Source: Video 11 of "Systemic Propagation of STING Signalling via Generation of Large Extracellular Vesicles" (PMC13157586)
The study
The authors use a Drosophila tumour model, in which clones of cells in the larval eye-antennal disc express oncogenic RasV12 and lack the polarity gene scribble. They study large extracellular vesicles in these tumours and test whether STING, JNK (Basket in flies) and FAK have any part in making them.

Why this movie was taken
It is one of a set filming tumour clone edges with different genes knocked down. Here the clone is RasV12, scrib-/- with Sting RNAi (line NIG R-3), from a larva 7 days after egg laying. The disc was dissected and filmed alive in culture medium by confocal microscopy. GFP (green) marks the clone cells; unlabelled areas are dark. Single panel, z-projection. The printed clock runs from 00:00 to 00:30 (hrs:mins); 31 frames, so about 1 min apart. Scale bar 10 µm. The identification rests on the file name in the caption; the other edge movies share this duration.

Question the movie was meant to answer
How does the edge of a Sting-knockdown tumour clone behave over 30 min, and how much, if at all, does it move?

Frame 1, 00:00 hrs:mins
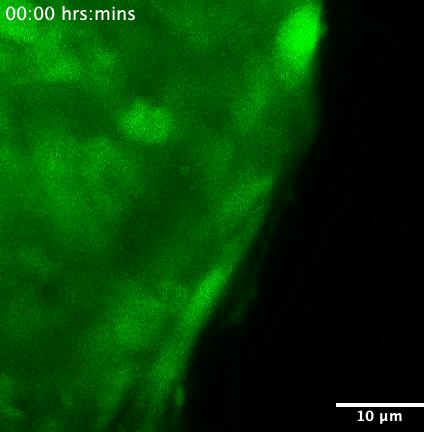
This is the margin of a tumour clone in a fly eye-antennal disc. In other work, RasV12 drives growth and survival while loss of Scribble dismantles apicobasal polarity; scrib loss alone triggers JNK-dependent death, but with active Ras, JNK instead promotes overgrowth and invasion [PMC2760524], partly through the actin cross-linker Cheerio [PMC4610234]. Such an edge could advance, bleb or shed large vesicles. Sting is knocked down here by RNAi, so the movie asks whether the edge still moves or makes protrusions, though this clone alone cannot assign a cause without its controls.

At the start the clone is a dense, nearly continuous mass of GFP-positive cells with no orderly epithelial pattern, as expected without Scribble. Cells along the margin are stretched parallel to it, giving a smooth boundary with no large blebs, which suggests tension or flattening around the mass. Brighter rounded bodies about 5–7 µm across, one at the margin and one deeper in, are probably individual cells with more GFP or rounded shape, though projection through depth could add to their brightness. A faint GFP-positive strand more than 10 µm long runs alongside the spindle-shaped marginal cells, set off by a narrow dark slit and widening into a wisp at its far end; a body 1–2 µm wide sits against the edge further along. These could be thin protrusions, vesicles or out-of-focus cells. The dark side may be unlabelled tissue or medium.

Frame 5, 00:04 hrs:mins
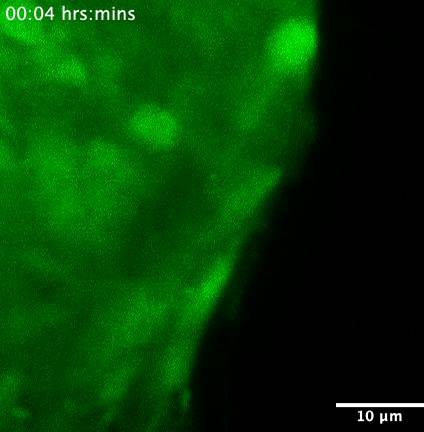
The clone edge is deforming locally without advancing as a sheet. Over four minutes the margin by the lowest spindle-shaped cells shifts outward by only about 0.5 µm, while the part by the bright marginal cell draws inward by up to 1 µm and a spur under 1 µm on that cell's outer face flattens away. The bright cell becomes rounder, and the tip of the nearest spindle cell slides toward it, closing the distance between them by about 2 µm. The weakly GFP-positive margin between them hardly moves, so it stands out as a shallow bulge as the edge above it draws in. Actomyosin contraction in the marginal cells could do this, but neither actin nor myosin is labelled.

The deeper round cell also moves about 1 µm toward the margin, so part of the outward shift is probably whole-tissue drift or tilt; rounding could likewise reflect a changing view of the cell.

The strand and wisp outside the edge fall to about half their brightness, by retraction or by leaving focus. A bead about 1 µm wide on the strand appears to slide 2–3 µm along the edge and is lost by 00:03, into the strand or out of focus, without a visible separation. The 1–2 µm body stays against the margin, so this Sting-knockdown edge is not static, but its movement is small.

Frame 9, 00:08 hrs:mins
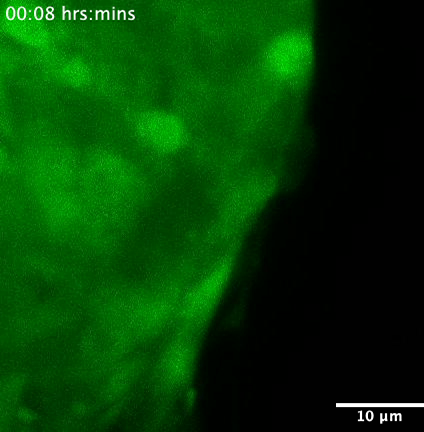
The clone edge keeps deforming slowly, but not by further shortening between its marginal cells. The bright round cell and the tip of the nearest spindle cell both move about 1 µm along the margin in the same direction, keeping their spacing, so the earlier closing has stalled. The deeper round cell shares some of this shift, which points partly to whole-tissue drift. Drift within the plane cannot explain everything: that cell and the bright marginal cell come about 1.5 µm closer, the margin just beyond the bright cell draws in by up to 1 µm, and the margin further along moves outward by about 0.5 µm. The mass is therefore probably straining internally, through cell contraction or relaxing tissue tension, although tilt could mimic this.

The weakly GFP-positive bulge between the two marginal cells persists as a dim, broad lobe. It could be a thin cell extension or an out-of-focus cell; it has no neck suggesting a forming vesicle. The wisp outside the edge returns to its starting brightness and the dark slit behind it reopens, so its earlier fading was probably a loss of focus rather than retraction. The small body moves with the margin and stays attached.

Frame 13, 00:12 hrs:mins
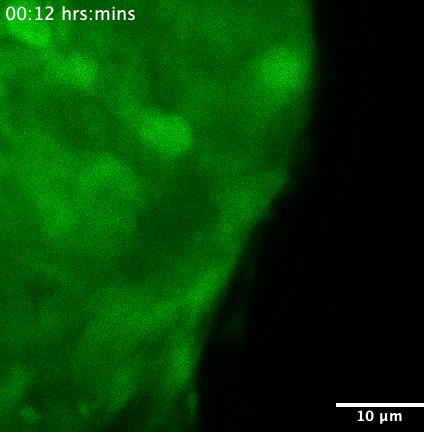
The margin has resumed shortening between its cells, so the stall was temporary. The bright round cell slides gradually about 2 µm along the edge toward the spindle-shaped cell, whose leading tip shifts outward by about 1.5 µm, and the distance between them falls by roughly 2 µm. The deeper round cell moves less than 1 µm, so uniform in-plane drift cannot account for this; contraction or cell rearrangement within the mass probably contributes.

The bright cell also settles slightly inward, leaving a thin weakly GFP-positive layer outside it. It dims and the lower spindle cell blurs while the deeper cell stays bright, which fits the margin tilting or sinking in depth better than general GFP loss.

The spindle tip broadens into a shoulder as the dim lobe beyond it becomes fainter, without pinching off. The small attached body also loses definition. The clone edge is thus reshaping without clear net advance or visible shedding.

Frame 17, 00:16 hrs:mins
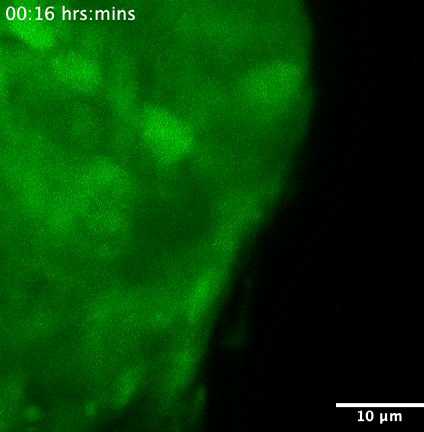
Individual tumour cells keep changing shape, but the clone edge still does not advance as a front. The deeper bright cell goes from rounded, through a bean-like form with a trailing side, to an angular wedge while its centre stays almost in place. Drift within the plane would not do this; cortical contraction, neighbours pulling on it, or a different depth coming into view could.

The bright marginal cell moves about 1.5–2 µm inward and along the edge, becoming dimmer and more oblique, so the weakly GFP-positive layer outside it is more evident. The spindle cell's body stays nearly still while its pointed tip fades into that layer, so the tip may have retracted or left focus, and continued shortening between the two cells is not established.

Outside the edge, the wisp stands clear as a small triangular flap about 2–3 µm wide, tied to the margin some 8 µm away by a thin strand with a dark slit behind it. This looks like a flattened cell process or retraction fibre running beside the clone rather than a free vesicle. Further along, the margin shifts outward by 1 µm or less. The small body there is distinct again, so its earlier blurring was probably focal; it remains attached, and no shedding is visible.

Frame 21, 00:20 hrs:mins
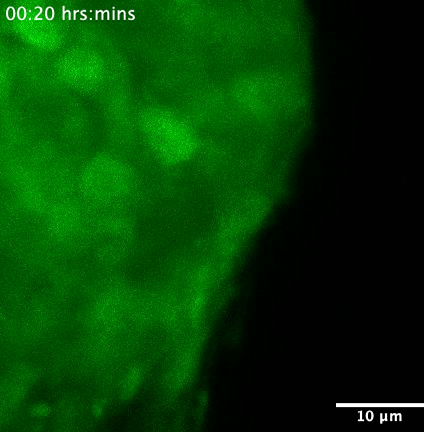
The marginal cells are still rearranging under a nearly stationary boundary. The bright marginal cell appears to move about 2 µm, mostly inward, as the weakly GFP-positive layer outside it widens. It is now only slightly brighter than its surroundings, and its outer end fades in place while its inner end brightens, so a cell tilting or sinking past the focal depth could give much of this shift. The upper spindle cell shifts up to 1 µm the opposite way, toward the margin. Uniform drift within the plane cannot produce opposed movements; cells sliding past one another, with Scribble loss probably weakening their ordered contacts, could, as could tilt.

The spindle tip is distinct again, but as a blunt end set about 2 µm back from where its point stood at 00:12, so it has probably withdrawn partly as well as changed focus. The gap to the bright marginal cell is about 12 µm, much as at 00:12, so the shortening does not clearly continue.

The wedge-shaped deeper cell lengthens slightly while staying in place, and a rounded neighbour further inside becomes clearer, perhaps through rounding or a depth change. The flap outside the edge dims only slightly and keeps its position, while the small body stays attached. No bleb or detaching vesicle is visible.

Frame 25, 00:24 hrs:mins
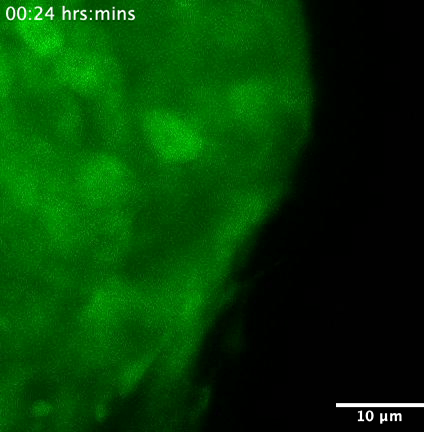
The Sting-knockdown clone edge now shows a thin process reaching beyond an otherwise nearly stationary boundary. A very faint GFP-positive strand becomes visible from about 00:22, and by 00:24 it runs roughly 6 µm obliquely outward from the margin beside the lower spindle cell, close to where the earlier strand met the edge. It could be an actin-supported filopodium or a fibre left attached to something outside the clone, but an existing strand coming into focus is equally possible, since no growing tip can be followed.

Just inside this margin, a small oval GFP-positive profile stretches over the four minutes into a streak about 6 µm long, nearly parallel to the edge. This is probably a cell elongating under local tension, although tilt could expose more of its length.

The bright marginal cell, now a diffuse patch, moves about 1 µm further inward while the wedge-shaped cell shifts slightly toward the margin, continuing their opposed movement. The small attached body draws out from about 00:21–00:22 into a curved rim 2–3 µm long with a dimmer interior facing the clone, as a fold or a swelling body might. It stays attached, and no bleb or detaching vesicle is visible.

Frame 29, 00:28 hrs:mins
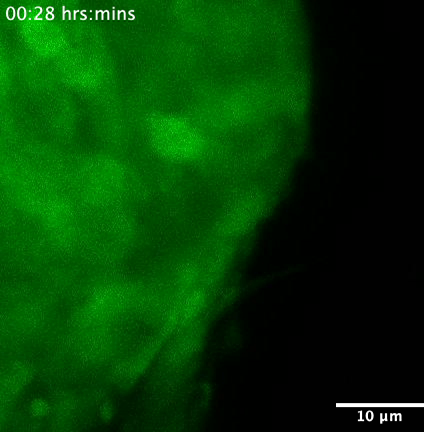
The Sting-knockdown clone edge keeps its thin process and appears to lengthen it while the boundary behind stays nearly still. The strand's base holds beside the lower spindle cell as its visible tip reaches about 2 µm further out over four minutes, making it roughly 8 µm long. It also bows and swings to a shallower angle, which fits a flexible, loosely held process better than a taut fibre. Actin-driven filopodial growth is plausible, though the strand also brightens along its length, so coming into focus could lengthen it too. It stays continuous with the margin, and nothing buds from it.

Above the upper spindle cell, the smooth margin breaks into a small step: one or two short points show at about 00:26, and by 00:28 the thin marginal layer ends in a corner overhanging a notch. This could be a lamella edge lifting or the neighbouring margin drawing in.

Inside the edge, the streak now joins the bright part of the lower spindle cell, forming a slender profile about 12 µm long with a dark cleft on its outer side. This could be one cell stretched along the edge or two overlapping cells, seen more clearly after a depth change.

The bright marginal cell blurs and drifts about 1 µm inward, the curved rim of the small body stays attached, and no vesicle visibly detaches.

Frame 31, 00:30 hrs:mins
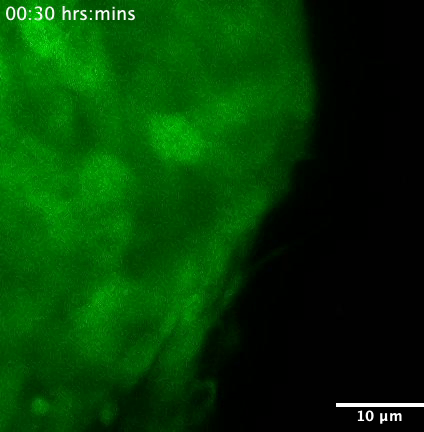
The clone ends the recording still remodelling its surface, but without advancing as a front. The thin process keeps its length for a minute, then swings about 2 µm along the edge by 00:30; its bright part is about 7 µm long and a barely visible continuation reaches to about 10 µm. This supports a flexible process but leaves its growth unproven. Its base now continues into a thin GFP-positive layer beside the lower spindle cell, with a dark cleft between them, so it may come from a flattened cell edge rather than a filopodium. A changing focal depth could also expose that layer.

Further along, the small attached body widens over two minutes from a curved, partly open rim into a nearly closed loop about 2–3 µm across, with a dimmer interior. It could be an inflating bleb, a folded process or a large vesicle held at the margin; a depth change could also reveal the rim. It stays against the clone.

The step in the upper margin sharpens into a pointed corner jutting about 2 µm beyond the notch beside it, while the margin above bulges only about 0.5 µm outward. Over 30 minutes, this Sting-knockdown edge therefore deforms locally by a few micrometres without visible vesicle detachment; Sting's role needs the control edges.

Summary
The clone combines RasV12 with loss of scribble, a pairing known from other work to turn JNK toward invasion and actin remodelling [PMC2760524, PMC4610234]. Its GFP-positive cells form a disordered mass, with cells stretched along the margin. From 00:00 to 00:30 the mass deforms slowly and no front advances. The bright marginal cell moves inward and along the edge, about 9–10 µm from its start by 00:24, but from about 00:16 it is only a diffuse patch barely brighter than its surroundings. Clone-wide GFP and the deeper bright cell keep their brightness, so it probably tilts or sinks rather than bleaches. The deeper cell changes from rounded to wedge-shaped by 00:16 and shifts 3–4 µm toward the margin overall. A faint strand ending in a small flap lies outside the edge from the start; it dims by half at 00:04 and recovers by 00:08. A thin process appears beside the lower spindle cell from about 00:22, reaches roughly 8 µm by 00:28 and swings by 00:30. The small body at the margin becomes a curved rim by about 00:22 and a 2–3 µm loop by 00:30, and a pointed corner forms on the upper margin in the last four minutes. No vesicle visibly detaches.

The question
Answered for this clone. The edge moves little and unevenly, by about 0.7 µm on average over 30 minutes. The upper margin draws inward by about 1–2.5 µm, the middle stays within about 1 µm of its start, and the lower margin shifts outward by about 0.5–1 µm, rising to 2–3 µm only at the small body. Structures inside the clone shift about 2–4 µm outward, so much of the lower movement is probably tissue drift or tilt. In the paper's matching tumour edge without knockdown, measured the same way, the edge also fails to advance, moving about 1.0 µm on average, and the other Sting RNAi line edge moves about 0.5 µm. All three shift about 0.3 µm in a typical four minutes. The edge without knockdown carries more loops and fine spikes throughout, and GFP specks of 1–2 µm² drift past it. Here no such body persists beyond the edge, although specks also pass the other Sting-knockdown edge. With one clone of each, overall edge movement gives no clear sign of a Sting effect, and any difference in protrusions or specks is only a suggestion.

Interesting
1. The bright marginal cell approaches the deeper cell, from about 20 µm to 9 µm apart by 00:24. It may be sliding inward past its neighbours. I have moderate confidence in the relative movement up to 00:16, less after that, and low confidence in the cause. Three-dimensional stacks with membrane and myosin reporters, with and without Rok inhibition, would separate migration or contraction from tilt.

2. The late thin process bends and swings, and appears continuous with a thin marginal layer. It leaves the edge close to where the early outside strand joined it, and it brightens as it lengthens, so it may be an older strand coming into focus. It could be a filopodium, a flattened cell edge or a retraction fibre. I am confident that it is present, but not that it grows. Faster volumetric imaging with an F-actin reporter and a basement-membrane marker could distinguish these.

3. The attached body turns into a curved rim and then a loop over roughly nine minutes without leaving the clone. It could be a stalled large vesicle, a bleb or a fold, and my confidence in any one is low. A membrane marker, longer imaging and correlative electron microscopy would show whether it closes or separates; several matched control and Sting-knockdown clones would show whether retention differs.

